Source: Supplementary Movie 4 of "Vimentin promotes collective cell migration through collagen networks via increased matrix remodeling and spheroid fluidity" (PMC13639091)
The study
The authors embed spheroids of mouse embryonic fibroblasts, wild-type or lacking the intermediate filament protein vimentin, in 3D collagen I gels (1.5 mg/ml). They film the spheroids and the surrounding gel to test what vimentin does in collective cell migration and in the mechanical interaction of the spheroid with the matrix.

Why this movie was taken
It belongs to the traction-force-type measurements. It shows one vimentin-null (Vim-/-) spheroid; a companion movie shows a wild-type one. Fluorescent 2 µm beads mixed into the gel mark its position, and their displacement was computed by particle image velocimetry. Single panel, widefield, 10x objective. The colours are not explained: the yellow image is presumably the bead channel, the cyan marks the displacement vectors, and the red line the detected spheroid outline. The map covers 24 h, with imaging begun about 3 h after the gel was set; images were taken every 15 min, but the file has only 9 frames with no printed clock, so the frame interval is unsure. Scale bar 100 µm.

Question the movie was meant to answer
Does the collagen around a vimentin-null spheroid move over time, and if so in what direction, how much and where?

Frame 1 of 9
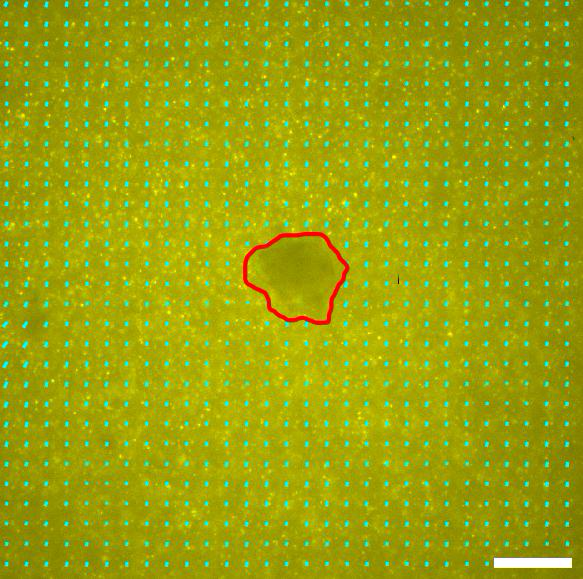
The system is a cluster of vimentin-null fibroblasts, roughly 130 µm across, embedded in a collagen I network that it can grip, pull and push. Fibroblasts normally attach to collagen through integrins, and actomyosin contraction passes through those adhesions into the fibres, so a contracting or invading spheroid typically draws the gel inward. Pushing by a spreading or growing cell mass would instead move it outward. Vimentin filaments interlink with actin and microtubules and help cells resist large deformation, so the experiment asks how much matrix movement these cells can still produce without them. The beads report where the collagen goes; they do not give force directly, which would also require the gel's mechanics.

At this starting point the spheroid has barely displaced its matrix. The vectors are little more than dots, and they share a similar slight tilt on all sides instead of converging on the cluster or radiating from it, which suggests small whole-field drift more than traction. The few longer ones lie at the far margin, away from the cells, so they are probably not caused by the spheroid. The cell mass appears as a bead-poor, dim region, compact but with an angular border. Those corners could be early protrusions or simply its initial shape; individual cells are not resolved.

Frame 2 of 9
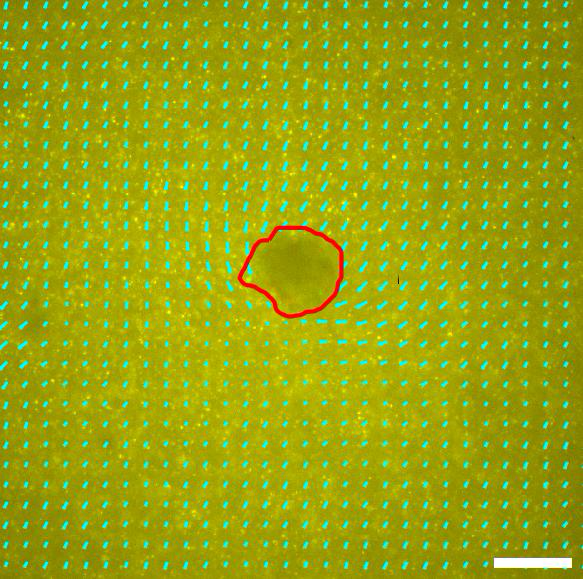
The vimentin-null spheroid has begun, very slightly, to draw collagen toward itself, so these cells can probably engage and load the matrix without vimentin. Each arrow starts from a regular grid point, which gives its direction: arrows are longer above and to the right, nearly cancelled at the lower left, turned sideways just below and steeper on the left. A uniform drift plus an inward displacement centred on the spheroid produces this pattern, fading over roughly one to two spheroid widths. Outward pushing would tilt the arrows the other way. Actomyosin contraction passed through integrins into the fibres is the likely cause.

The matrix has moved far less than the longer arrows suggest. The beads next to the cells have shifted inward by only about 0.2 µm, and the shared drift of about half a micrometre has not grown, so the arrows are magnified more here than in frame 1.

The cell mass keeps about the same size. Its outlined lower-right corner has rounded off while a point has formed on the left, possibly protrusions withdrawing and extending, although outline detection could contribute.

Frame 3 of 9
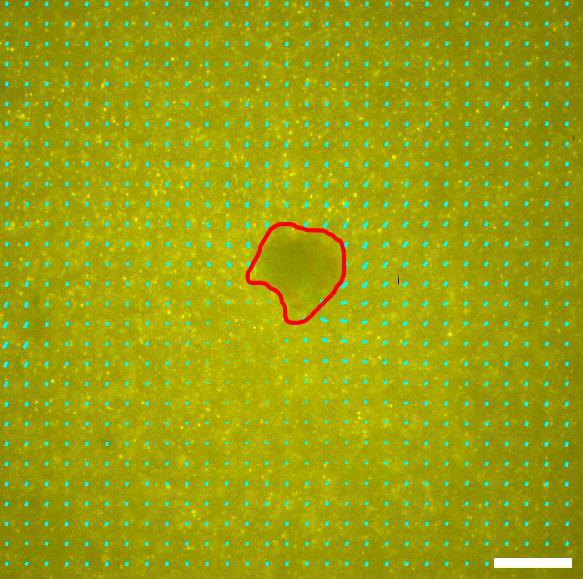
The spheroid has pulled its collagen further in, although the shorter arrows seem to say the opposite. The beads beside the cells have moved inward by about 0.6 µm from where they started, against about 0.2 µm in frame 2, and the shared drift has grown to about 1 µm instead of fading. The arrows must therefore be drawn at a smaller magnification here, so their length should not be compared between frames; their pattern within one frame still can be. That pattern has become more clearly convergent: arrows to the right tilt toward the cells, and those just below and at the lower right now point up at them, against the drift. Actomyosin pulling through integrins probably produces this local field. Because positions are measured from a fixed starting image, the displacement accumulates, and the gel has not moved back.

The cell mass keeps its dim core, but its outlined lower end has narrowed into a blunt projection and the left point has drawn in slightly. Uneven protrusion could do this, but outline detection in the brighter lower margin may contribute.

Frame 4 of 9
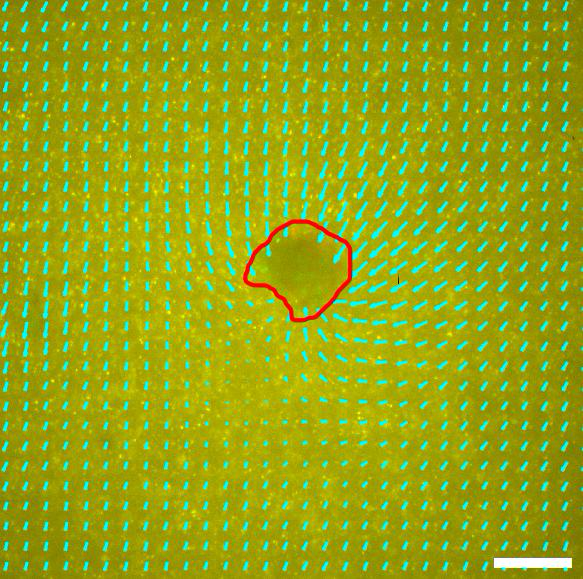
The vimentin-null spheroid is pulling its collagen inward, so these cells can contract the matrix collectively without vimentin. Arrowheads are now plain and confirm the direction: collagen above and to the right has moved toward the cells, collagen on the left bends in toward them, and collagen just below has moved up against the whole-gel drift. Outward pushing would not give this convergence. Actomyosin pulling through integrin adhesions, transmitted along linked fibres, is the probable cause.

The real advance is modest. Beads next to the cells are now about 1 µm inward of their starting positions, up from about 0.6 µm, while the shared drift stays near 1 µm; the roughly threefold longer arrows are mostly higher magnification. Drift adds to the pull at the upper right and nearly cancels it at the lower left, so the lopsided field need not mean stronger cells on one side. Pull and drift balance about 150 µm below the cells, a little more than one spheroid width.

The cell mass changes little, so this matrix motion does not require obvious invasion or compaction.

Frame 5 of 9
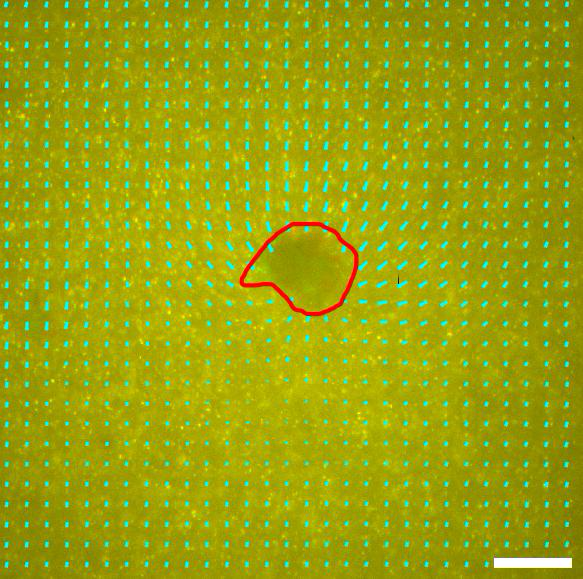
The vimentin-null cells have drawn collagen still closer, even though the arrows are half as long as in frame 4. Beads beside the spheroid now lie about 1.6 µm inward of their starting positions, up from about 1 µm, and the shared drift has also grown, to nearly 2 µm. Only a lower arrow magnification reconciles the two, so the shorter arrows are not a sign of relaxing actomyosin. The steady build-up fits cells that keep taking up collagen by contraction; in tumour spheroids, too, inward matrix deformation grows monotonically with time (PMC7192581).

Arrows from above, left and right converge on the spheroid, and those just below still point up at it. The drift has lost most of its leftward tilt in this map, so the left side bends in more nearly like the right, which supports the earlier view that drift caused much of the lopsidedness.

The outline's left point has sharpened into a taper, its blunt lower projection has rounded off and its right edge bulges slightly. The taper encloses an area as bright as the gel, outside the dim core, so it could be a thin cellular extension or matrix caught by the outline.

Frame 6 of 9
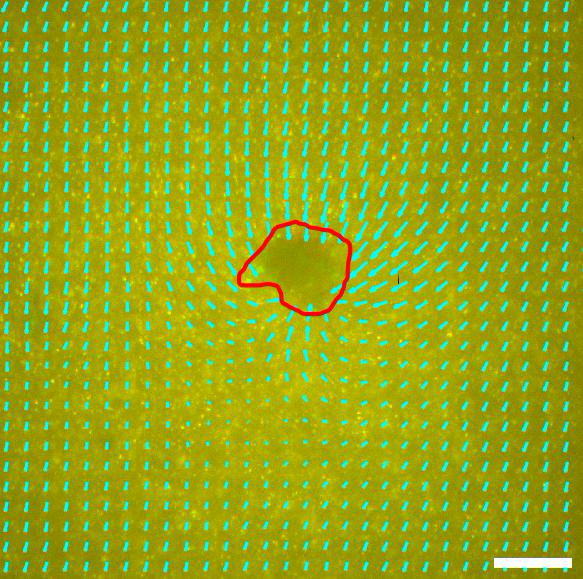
The vimentin-null spheroid holds the collagen it has drawn in, now visibly from every side. Arrows above and to the right are much longer, and those just below point clearly up at the cells for about one spheroid width. The beads beside the cells, however, lie about 1.5 µm inward of their starting positions, the same as in frame 5 within error, and the shared drift is also unchanged at nearly 2 µm. The longer arrows therefore reflect a higher magnification, not a surge of pulling. A displacement that stays put means the cells have neither drawn in much more collagen nor let it recoil, which fits sustained actomyosin tension or a gel already remodelled in place; the beads cannot separate these.

Pull and drift balance about 165 µm below the cells, little changed from frame 5, as expected if both have kept their size.

The outlined left taper persists, but the area inside it is still gel-bright and the dim core has not extended into it, so a protrusion remains uncertain. The right edge has drawn in slightly, and the cells show no clear outward invasion.

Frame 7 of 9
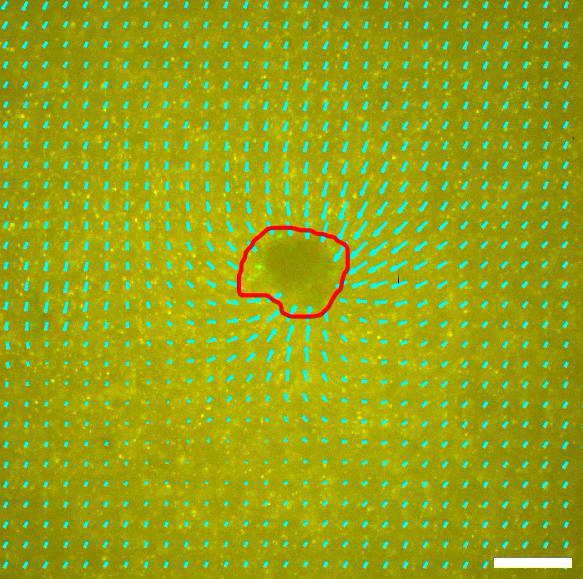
The vimentin-null spheroid keeps pulling collagen inward, and that pull now stands out more clearly against the whole-gel drift. Beads beside the cells lie about 2 µm inward of their starting positions, up from about 1.5 µm, while the shared drift has fallen from nearly 2 to about 1.4 µm. Arrows above the cells, where drift adds to traction, have shortened; those below, where drift opposes it, have lengthened and fan in from the lower left too. The point where pull and drift cancel has moved from roughly 165 to 195 µm below the cells. Weaker drift explains much of that shift, with a modest gain in inward displacement besides. Because the displacement accumulates, this shows more collagen drawn in, which need not mean stronger contraction at this moment. Fibrous collagen probably helps carry actomyosin tension this far.

The left point has become a broad shoulder, perhaps as neighbouring cells spread there. However, the dim core has not widened with it and the shoulder is bright like the gel, so outline detection may have enclosed some matrix. Clear invasion is still not visible.

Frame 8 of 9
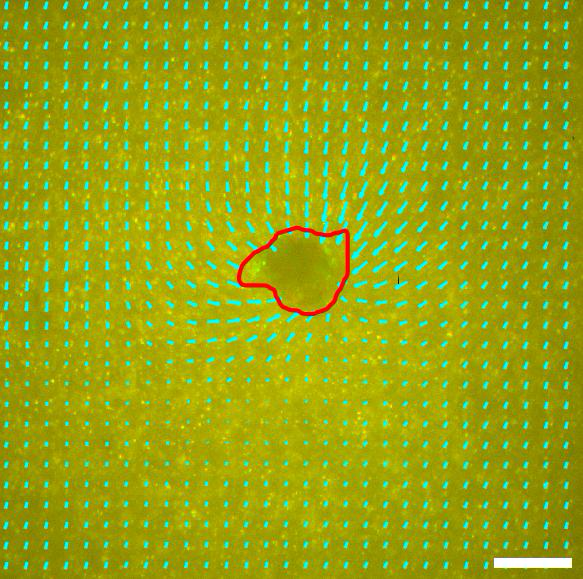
The vimentin-null spheroid still holds collagen inward on all sides, with the left side catching up. Beads around the cells average about 2.2 µm inward of their starting positions, little more than in frame 7. Along the lower left flank arrows have lengthened toward the cells, and with drift removed the inward displacement on the left is larger too, so local pulling there has probably increased, though the gain is small. Below the cells arrows have shortened and the point where pull and drift cancel has retreated to roughly 145 µm. With the drift removed, the beads below sit about as far inward as before; a slightly stronger opposing drift and a lower arrow magnification account for most of the apparent weakening. The collagen there has not clearly recoiled, so tension has probably not been released.

The broad shoulder has narrowed back to a taper, which suggests the shoulder included matrix. A new upper-right corner has appeared, but it and the taper are both gel-bright and lie outside the unchanged dim core, so clear invasion is still lacking.

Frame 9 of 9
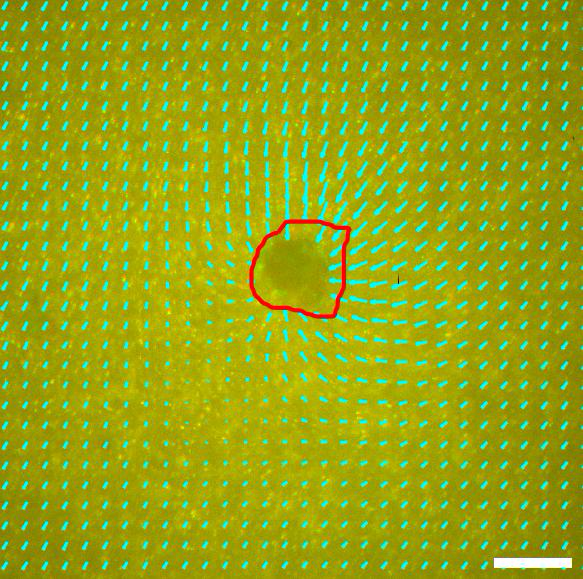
The vimentin-null spheroid has drawn its collagen in further than at any earlier frame. Beads beside the cells now lie roughly 3.8 µm inward of their starting positions, up from about 2.2 µm, the largest step of the movie. The gain is greatest below and to the right and small on the left, so the cells or the surrounding fibres are probably loaded unevenly. Arrows hardly show this advance because they are drawn at a lower magnification. A burst of actomyosin contraction could produce such a step, as could yielding of the collagen network or a longer gap between images.

The shared drift has also grown, to nearly 3 µm, and regained its leftward component: it adds to the pull above and to the right and nearly cancels it at the lower left. Upward motion below the cells still persists to about 180 µm despite that stronger opposing drift.

The left taper is gone, so either an extension withdrew or the outline had been enclosing bright matrix. The right-hand corners also lie outside the compact dim core, which has kept its size. These cells therefore load collagen, probably by actomyosin contraction, without clear invasion in this view.

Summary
Vimentin-null fibroblasts in the spheroid probably grip collagen through integrins and pull by actomyosin contraction, with linked fibres carrying the tension outward; the movie shows only the resulting matrix motion. If the nine frames evenly span 24 h, they are about 3 h apart, but this is unsure. The beads are compared with one fixed starting image, so displacement accumulates. With shared drift removed, beads about 90-170 µm from the spheroid centre have moved inward by about 0 µm in frame 1, 0.2 in frame 2, 0.6 in frame 3, 1.0 in frame 4, 1.6 and 1.5 in frames 5 and 6, 2.0 in frame 7, 2.2 in frame 8 and 3.8 in frame 9. The pull thus builds up, with a pause at frame 6 and the largest step at the end. Arrow length rises and falls because the arrows are magnified differently in each frame, not because the cells relax and pull again. Shared gel or stage drift grows overall from about half to nearly 3 µm and makes the field lopsided. The outline changes shape repeatedly, but the dim core stays compact and no clear invasion appears.

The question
Yes, the collagen moves, and the direction is inward: arrows already bend toward the spheroid in frames 2-3 and plainly converge from frame 4 on. Motion is strongest near the cells and, once drift is removed, falls to about half by roughly 200 µm from the centre. The amount is small, a few micrometres over the whole movie; these values are estimates averaged over wide patches of a compressed video, and may be slightly low. Where the arrows vanish below the cells (about 145-195 µm from their edge in frames 4-9) marks a balance of pull and drift, not the limit of the pull.

In the companion wild-type movie, the same measurement gives a faster rise, about 2 µm by frame 3 and 3 µm by frames 4-6, then a plateau near 3.3 µm. The null spheroid lags for most of the movie and reaches a similar displacement only in frame 9. One spheroid of each kind cannot establish an effect of vimentin, and force would also need the gel's mechanics. Elsewhere, vimentin knockout did not dramatically change traction of human corneal fibroblasts (PMC11240817).

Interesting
1. The inward field extends more than one spheroid width from the cells. Fibre alignment could carry tension this far; contracting fibroblasts in fibrillar collagen make deformation fields that macrophages sense from several hundred micrometres away (PMC6478854). I am fairly sure of the reach, unsure of the cause. Fit the drift-free decay with distance, and image fibres by reflection microscopy.

2. The displacement accumulates without clear recoil, as in tumour spheroids, where inward deformation grows monotonically (PMC7192581). It could be stored elastic tension or lasting remodelling. Confidence in the build-up is good, in its cause low. Inhibiting myosin with blebbistatin would help: recoil would indicate elastic tension, its absence remodelling.

3. The null spheroid gains most in the last step, when the wild-type one has stopped gaining. Vimentin loss could slow load transfer to the matrix, or these two spheroids may simply differ in adhesion, cell number or focus. Confidence is low. Repeat with many spheroids at a fixed arrow scale and known frame times, and restore vimentin in the null cells.

